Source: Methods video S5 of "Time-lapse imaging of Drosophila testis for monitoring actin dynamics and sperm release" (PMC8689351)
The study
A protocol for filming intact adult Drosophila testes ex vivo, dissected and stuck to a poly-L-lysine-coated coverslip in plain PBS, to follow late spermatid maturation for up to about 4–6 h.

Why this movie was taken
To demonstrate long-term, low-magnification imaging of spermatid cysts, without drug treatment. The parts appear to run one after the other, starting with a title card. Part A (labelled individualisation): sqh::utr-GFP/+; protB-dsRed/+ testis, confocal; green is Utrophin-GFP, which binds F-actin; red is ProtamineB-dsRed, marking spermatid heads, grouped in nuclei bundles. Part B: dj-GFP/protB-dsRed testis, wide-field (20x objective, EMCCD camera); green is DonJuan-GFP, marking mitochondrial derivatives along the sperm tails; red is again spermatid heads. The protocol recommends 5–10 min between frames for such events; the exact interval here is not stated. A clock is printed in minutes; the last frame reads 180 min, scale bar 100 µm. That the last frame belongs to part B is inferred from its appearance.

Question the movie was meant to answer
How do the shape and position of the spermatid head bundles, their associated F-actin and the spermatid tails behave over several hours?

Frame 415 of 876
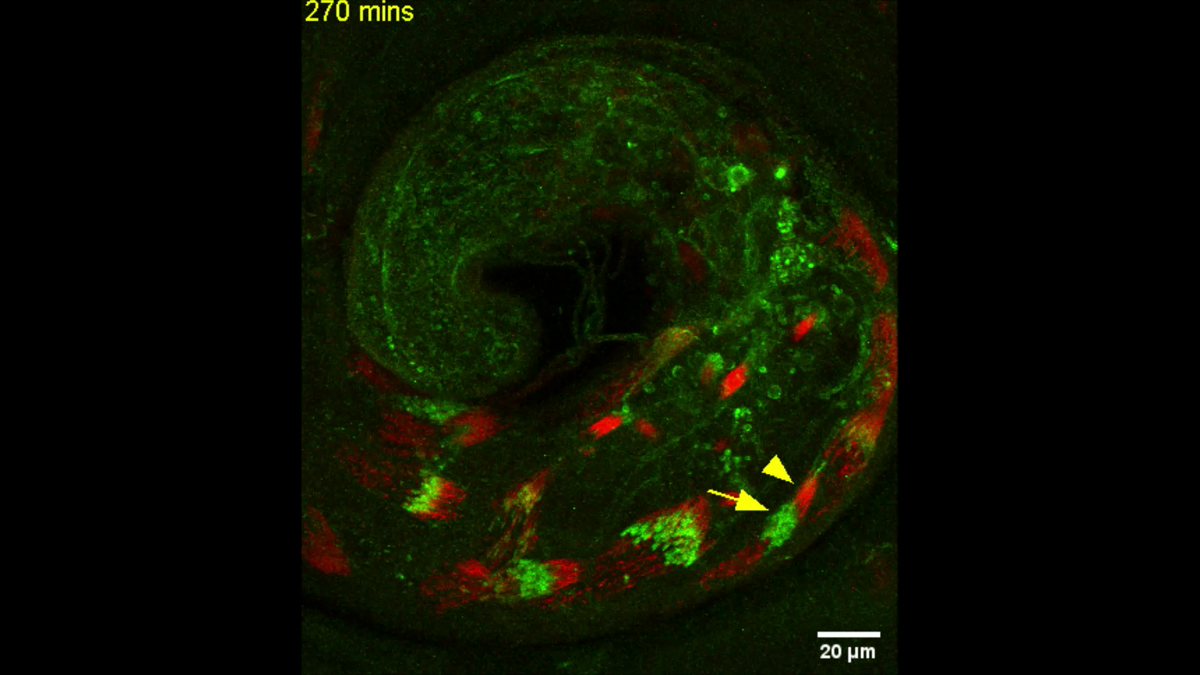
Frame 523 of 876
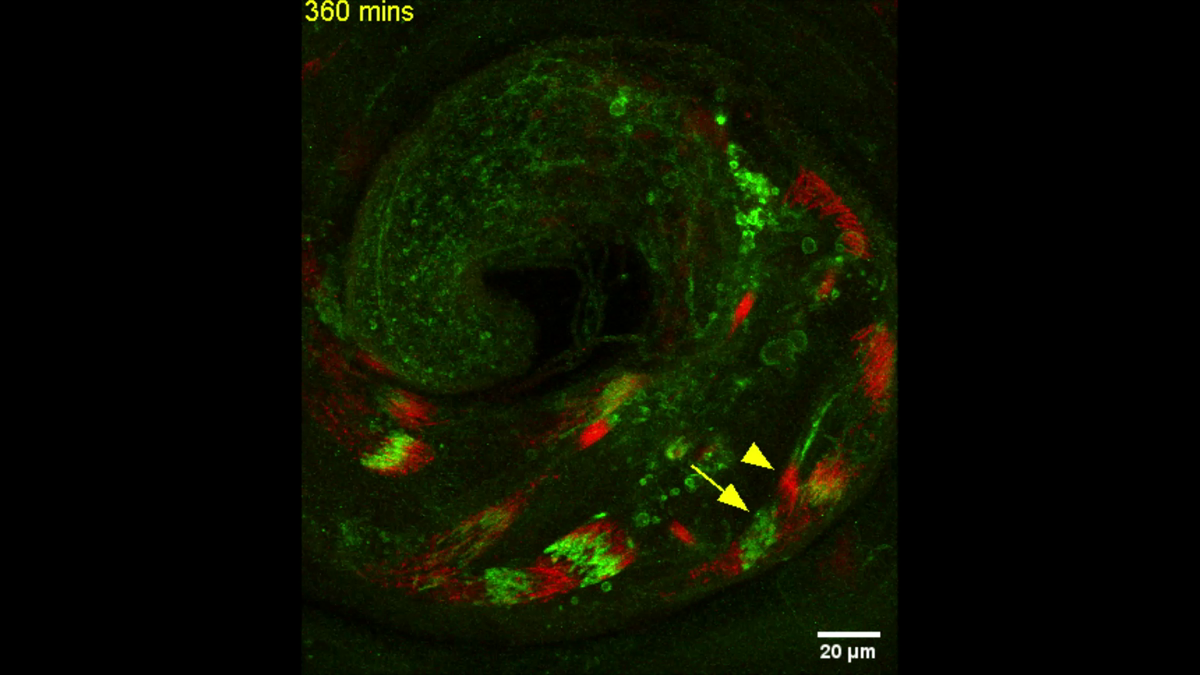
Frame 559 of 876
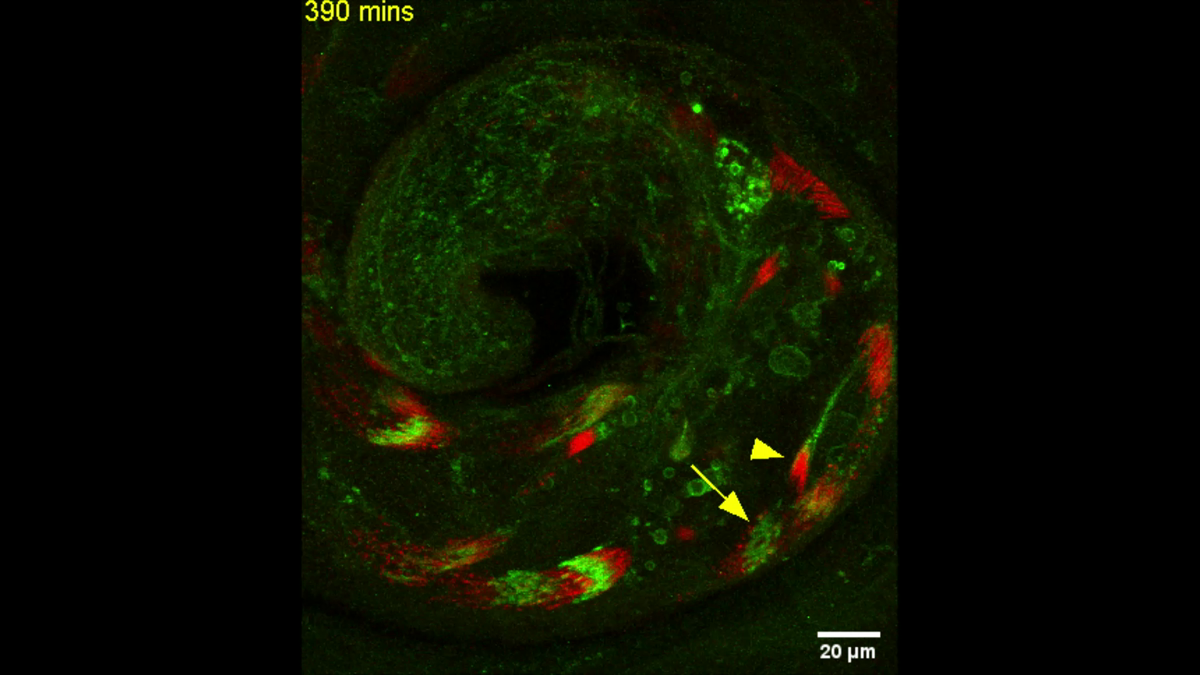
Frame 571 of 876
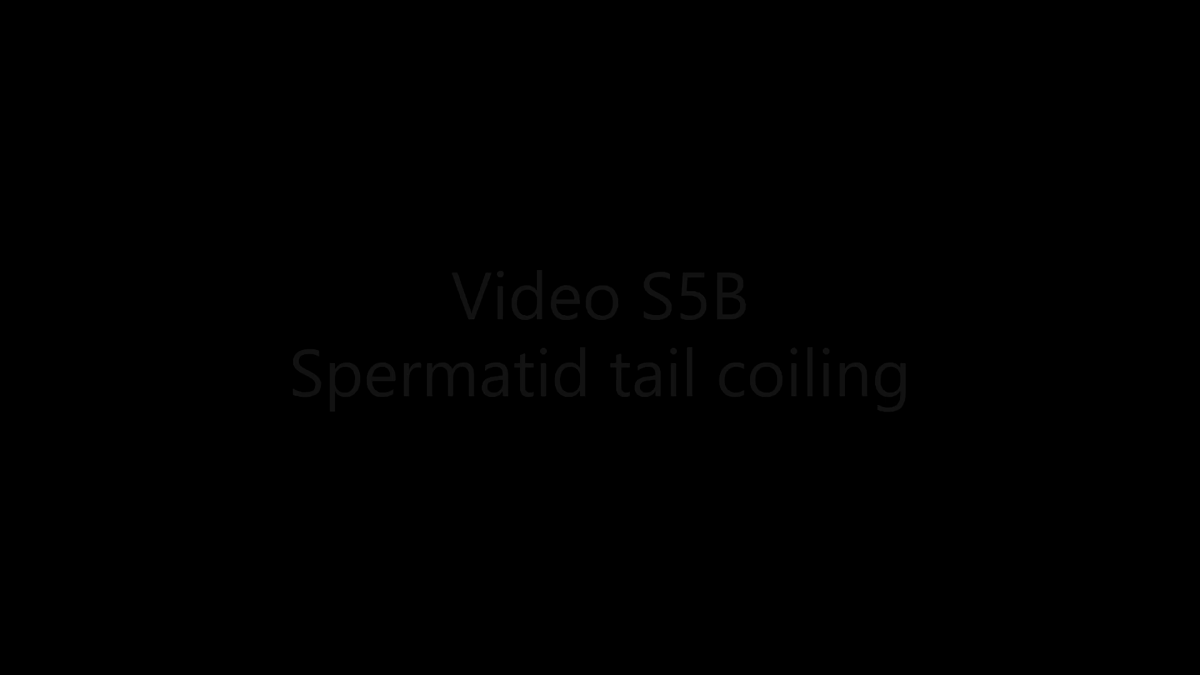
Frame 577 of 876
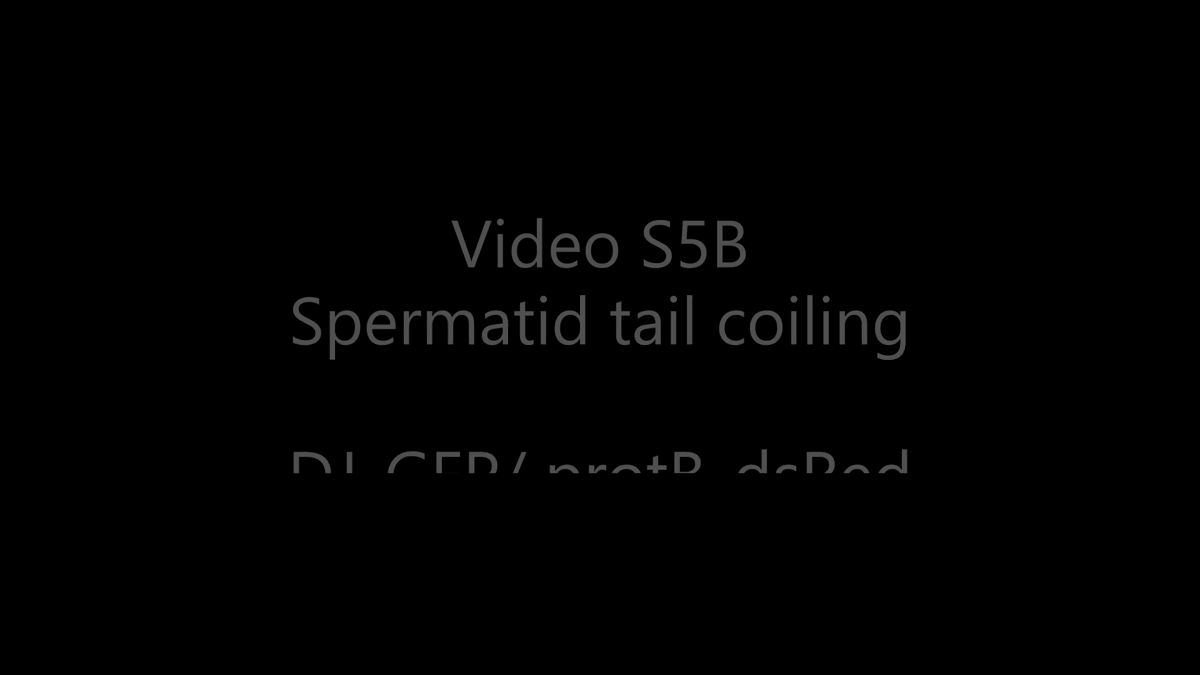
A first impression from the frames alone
A straight Utrophin-GFP strand grows from the basal end of the marked head bundle. The strand is short near 300 min, about 25 um by 345 min, and stays attached and straight until 390 min as the heads move toward the side from which it extends. It could be a head cyst cell process that anchors or pulls the heads. Earlier work describes actin extensions of this cell over basal head ends, but a long single process growing live is worth a closer look. The gap to the tailward actin block widens in the same period, so pulling on the heads rather than cone travel may explain that gap. A sheath-muscle edge coming into focus, or tissue stretched during the tailward slide, is also possible.

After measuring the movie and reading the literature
Actin line ahead of a sperm-head bundle
In one filmed fly testis, a thin actin-rich line becomes visible in front of one of five compact bundles of sperm heads; it brightens along a route that is already there rather than clearly growing out, and whether it pulls the heads is untested.

Whether this line pulls or anchors the sperm heads cannot be tested here: nothing was cut, no cell marker was filmed, and no comparable movie exists. What follows rests on one of five compact bundles in one testis.

The marked bundle compacts and slides tailward along the testis wall. In the last 90 minutes a thin Utrophin-GFP line appears ahead of it. The line is real over many of the distinct five-minute images. Near the heads it stands at least about six-fold above parallel lumen lines from 305 to 365 min, though by much less before that. It is well inside the muscle sheath.

It is not clearly a growing strand. Cross-profiles find a line in its far third in 14 of 14 images from 320 to 385 min, including the times when it was said to be short. A second measure disagrees at 350 and 365 min, where the far third is no stronger than its null. The bright stretch lengthens and shortens irregularly. What changes most is brightness, which roughly doubles between 330-340 and 360-380 min, without a matching change in field or local sharpness. A fan-shaped neighbour also slides about 24 um tailward, uncovering the space beside the line. Before 320 min that neighbour hides the far part, so earlier growth remains possible.

I infer the actin-rich edge of a stretched head cyst cell, or its border with the neighbouring cyst. I first thought it a two-sided sleeve, but the profiles mostly show one line.

The gap between heads and actin block widens in two phases. From 250 to 345 min it grows from 12.4 to 17.8 um while both parts move tailward, the actin faster. From 345 to 380 min it grows to 26.1 um, about 70% of it by rostral head movement. The first reader was therefore right about the late gap, though the cause of head movement is untested. The advance follows the brightening, which would suit a tether. However, the line is bowed at 375 min, and the one other compact bundle tracked advances about 30 um with only a broad green band ahead. That bundle may be at another stage and the band could also carry load, so it is a weak control.

Figure 2A of the source shows the line at 390 min without comment; Figures 1 and 3-5 do not show it. The nearest opened paper describes head cyst cell actin extensions around the heads and slow head movement towards the seminal vesicle (PMC2683793). A single long line is what remains unreported in the passages read. Kapoor 2021 and Dubey 2016 could not be found, so priority is uncertain.

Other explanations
1. A load-bearing head cyst cell process that pulls or anchors the heads, about 15%. For: brightening (345-360 min) precedes the main advance (365-385), and the distance ahead then shortens by about 5 um. Against: the line is bowed at 375 while heads advance; 1 of 1 tracked compact bundle without a discrete line advanced about 30 um, from (729,358) at 310 to (766,272) at 390 min. That control is weak: it lies in the lumen, may be at another stage, and has a broad fibrous green band ahead that could also carry load. The other three line-free bundles were not tracked.
2. A new protrusion growing out before or during unmasking, about 10%. For: contrast is low before 305 min. Against: the far part is already present at 320-335.
3. Edge of the neighbouring cyst or another lumen cell, about 18%. For: follows the neighbour's flank at 285-335. Against: its near end stays at the marked heads as the neighbour leaves.
4. Local focus change, about 6%. For: diffuse at 355, sharp at 360. Against: local red sharpness unchanged, although red objects may lie at another depth.
5. Muscle sheath, about 1%: the line diverges from the wall.
Percentages are judgement.

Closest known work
Nearest: PMC2683793 (Desai 2009; opened by passages). Same: head cyst cell F-actin extensions at rostral head ends from the start of individualisation, and slow rostral movement of heads towards the seminal vesicle. Left as new: one discrete line about 15-30 um long ahead of the heads, seen live in one bundle; the passages read show none.
PMC6398457 (Dubey 2019; opened by passages). Same: highly extended head and tail cyst cells; live basal movement of their junction. Differs: septate-junction markers, no rostral actin line.
PMC8689351 (source, opened): line visible, undescribed.
PMC8950383 (not opened; abstract): cones that form but fail to move in a mutant; relevant only to the gap.
Kapoor 2021 and Dubey 2016, the most relevant papers, were not found by search and not read.

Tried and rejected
Minimal-path tracing always ends at the chosen anchor and at 290-315 min follows the neighbour's actin, so its lengths are not strand length. The fixed-line ridge measure fails at 370-375. A sleeve of two lines was tested and not established. Field gain, drift, field focus and local red focus do not explain the line. The actin-block track jumped to another object at 385, so the gap series stops at 380. The neighbour track is approximate: its search window moved the centre at some times. Muscle sheath rejected by position.

